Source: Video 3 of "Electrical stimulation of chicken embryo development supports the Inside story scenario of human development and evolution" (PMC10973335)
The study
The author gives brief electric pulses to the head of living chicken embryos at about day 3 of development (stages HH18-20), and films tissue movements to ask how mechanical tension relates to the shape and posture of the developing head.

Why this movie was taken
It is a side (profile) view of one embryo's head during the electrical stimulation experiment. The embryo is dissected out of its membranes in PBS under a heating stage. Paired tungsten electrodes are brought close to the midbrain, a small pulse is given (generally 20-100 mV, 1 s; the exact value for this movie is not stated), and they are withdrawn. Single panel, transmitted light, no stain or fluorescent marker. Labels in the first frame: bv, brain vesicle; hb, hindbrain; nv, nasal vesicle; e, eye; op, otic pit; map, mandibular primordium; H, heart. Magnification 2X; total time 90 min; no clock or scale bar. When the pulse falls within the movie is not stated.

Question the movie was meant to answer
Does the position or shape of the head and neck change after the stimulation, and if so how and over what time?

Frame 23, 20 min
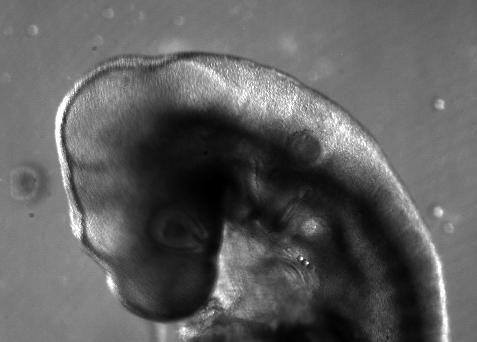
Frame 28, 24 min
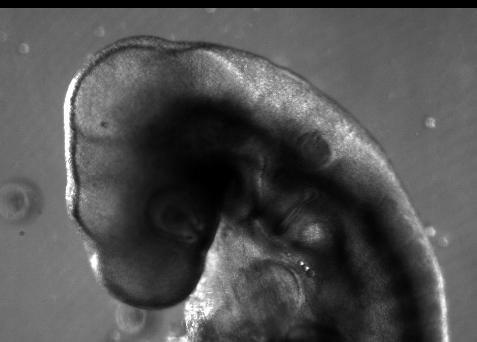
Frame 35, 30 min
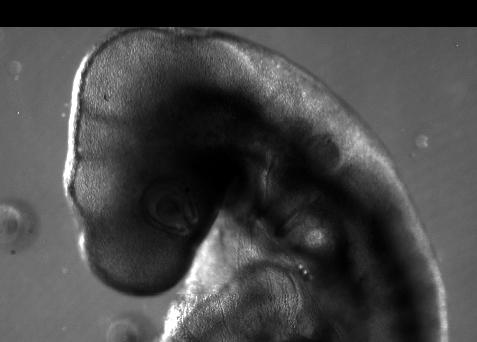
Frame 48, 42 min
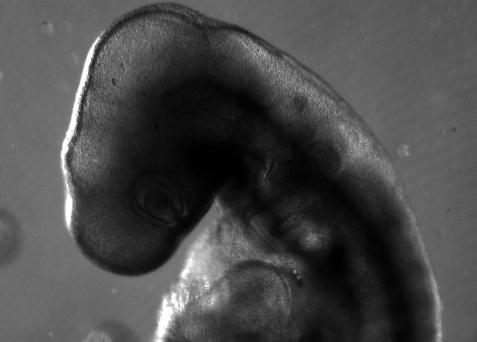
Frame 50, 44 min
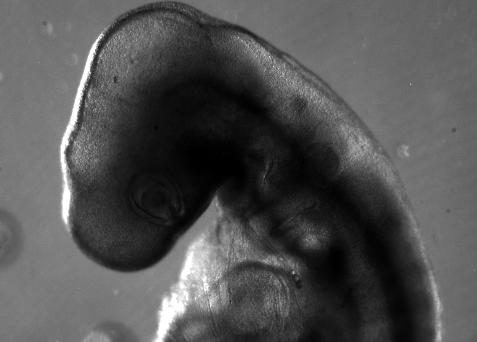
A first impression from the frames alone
Head extension after the electrodes leave has two phases: a fading shared rotation, then a renewed bend confined to head and neck. Seen: after the electrodes are withdrawn the face lifts away from the chest at about 2° per minute, slowing to about 0.5° per minute by 36 min with neck and trunk sharing the turn. The lift then quickens to about 1° per minute by 42 min, as the neck and trunk stop turning. Established: a single passive viscoelastic rebound should slow monotonically. Inference: the late quickening needs a second process, such as sustained dorsal actomyosin tension, pressure-driven straightening, or yielding of a ventral tether. A delay of about 20 min is too long for direct contraction by the pulse but would suit slow remodelling. A change of external support could mimic it.

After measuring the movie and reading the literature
Chick head lifts in two stages after pulse
In one electrically stimulated chick embryo the head first lifts by unbending along the neck, almost stalls, then lifts again by unbending in front of the ear pit while the neck stops and turns back; the cause is untested and none of five other movies repeated the full sequence.

No test of cause could be run: there is no sham, anchored embryo, inhibitor, pressure record or clock, and the full sequence appeared in 0 of 5 other movies. What follows is one embryo.

After the electrodes leave, the head lifts away from the chest. The first reader saw the lift fade, then quicken as the neck stopped turning. Frame-by-frame tracking confirms it. Relative to the pharynx the face extends at about 0.9° per nominal minute, slows to 0.25 around frames 35-40, then reaches 1.3. One decaying exponential fits badly; adding a later sigmoid cuts the error to 0.2-0.4°, against a jitter of 0.16°.

The stronger evidence needs no clock. In the first phase 5.3 of 13.4° between face and trunk lies between pharynx and trunk. In the second, 15 of 16.6° lies in front of the otic pit. From about frame 51 neck and trunk turn back. So the renewed bend is in the head, not head and neck.

Several measurements limit this. The second phase is 16° by the face patch, about 12° with affine tracking and 9° by the eye alone. Only the midbrain-otic part, 9.3°, is robust. Face and pharynx patches both narrow by about 15% meanwhile while the midbrain loses only 4%, which fits a roll out of the plane at least as well as brain contraction. Fig. 4D implies about half a minute per frame, so the delay may be nearer 12 than 20 minutes, and the reader's 'too slow for direct contraction' does not stand.

Other movies do not help much. Videos 18 and 19 have no second phase. Videos 11 and 12, with a weakening heart or bleeding, turn as a whole and then extend late at the head, without the earlier lift and stall. Support is a serious rival: the embryo lies on folded yolk sac and was turning before the pulse.

The source paper, the only one opened, reports rotation, 30° size, slowing and reversal. Its Fig. 4D samples every six minutes and steps over the stall. Fig. 3, named in the video legend, was not viewed. Three searches found nothing nearer.

I conclude that the two-phase projected movement is real and apparently unreported, and is not one simple rebound. A delayed tissue response to the pulse remains a possibility, not a result.

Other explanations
1. Change of external support or contact (settling, adhesion, a ventral tether giving way), about 30%. FOR: pharynx, otic pit and trunk reverse together from about frame 51; the whole embryo was already turning before the pulse and jumps at 22-23; it rests on folded yolk sac. AGAINST: support change alone should turn regions together, yet the angle between midbrain and otic pit opens.
2. Out-of-plane roll or yaw adding to or mimicking phase 2, about 25%. FOR: face and pharynx patches both narrow by about 15%; eye and otic pit change in appearance. AGAINST: the two-phase order survives in eye, face and midbrain-otic angles and under affine tracking.
3. Uneven frame timing, about 5%. AGAINST: Fig. 4D spacing looks roughly even and the regional shift is clock-free.
4. Late effect of handling or of opening the heating-stage hole, about 5%. FOR: Video 19 extends without current. Not testable here.
5. Single passive viscoelastic recoil: rejected for the projected angles.

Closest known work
Nearest paper opened: PMC10973335 (the source). Same embryo and movement: rotation, size, slowing, reversal, a contraction offset in dorsal view, and retrograde flexure on bleeding or heart weakening. Left as new: the stall, the second acceleration and the rostral shift of the bend, in one embryo.
PMC9674774 (chick nose morphogenesis; seen only as a search result in a check, not opened): no such time course in the opening shown.
Three searches found nothing else on the time course of head extension in dissected chick embryos; they cover titles and abstracts of open papers only. No paper other than the source was opened.

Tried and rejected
Single exponential: rejected. Clumped frames as sole cause: unlikely. Tracker error: rejected by synthetic rotation and step-2 chaining. Canvas and brightness jumps at 46-47, 50-51 and 55-56: relative angles run smoothly through them. Frames 77-78 are a real discontinuity (pharynx r 0.74), so the decline was not interpreted across it. A bend between face and midbrain: not kept, because the eye patch alone does not show it. Brain shrinkage as the established cause: not kept (midbrain only about 4%). Repeat in stimulated and unstimulated embryos: sought, not found.

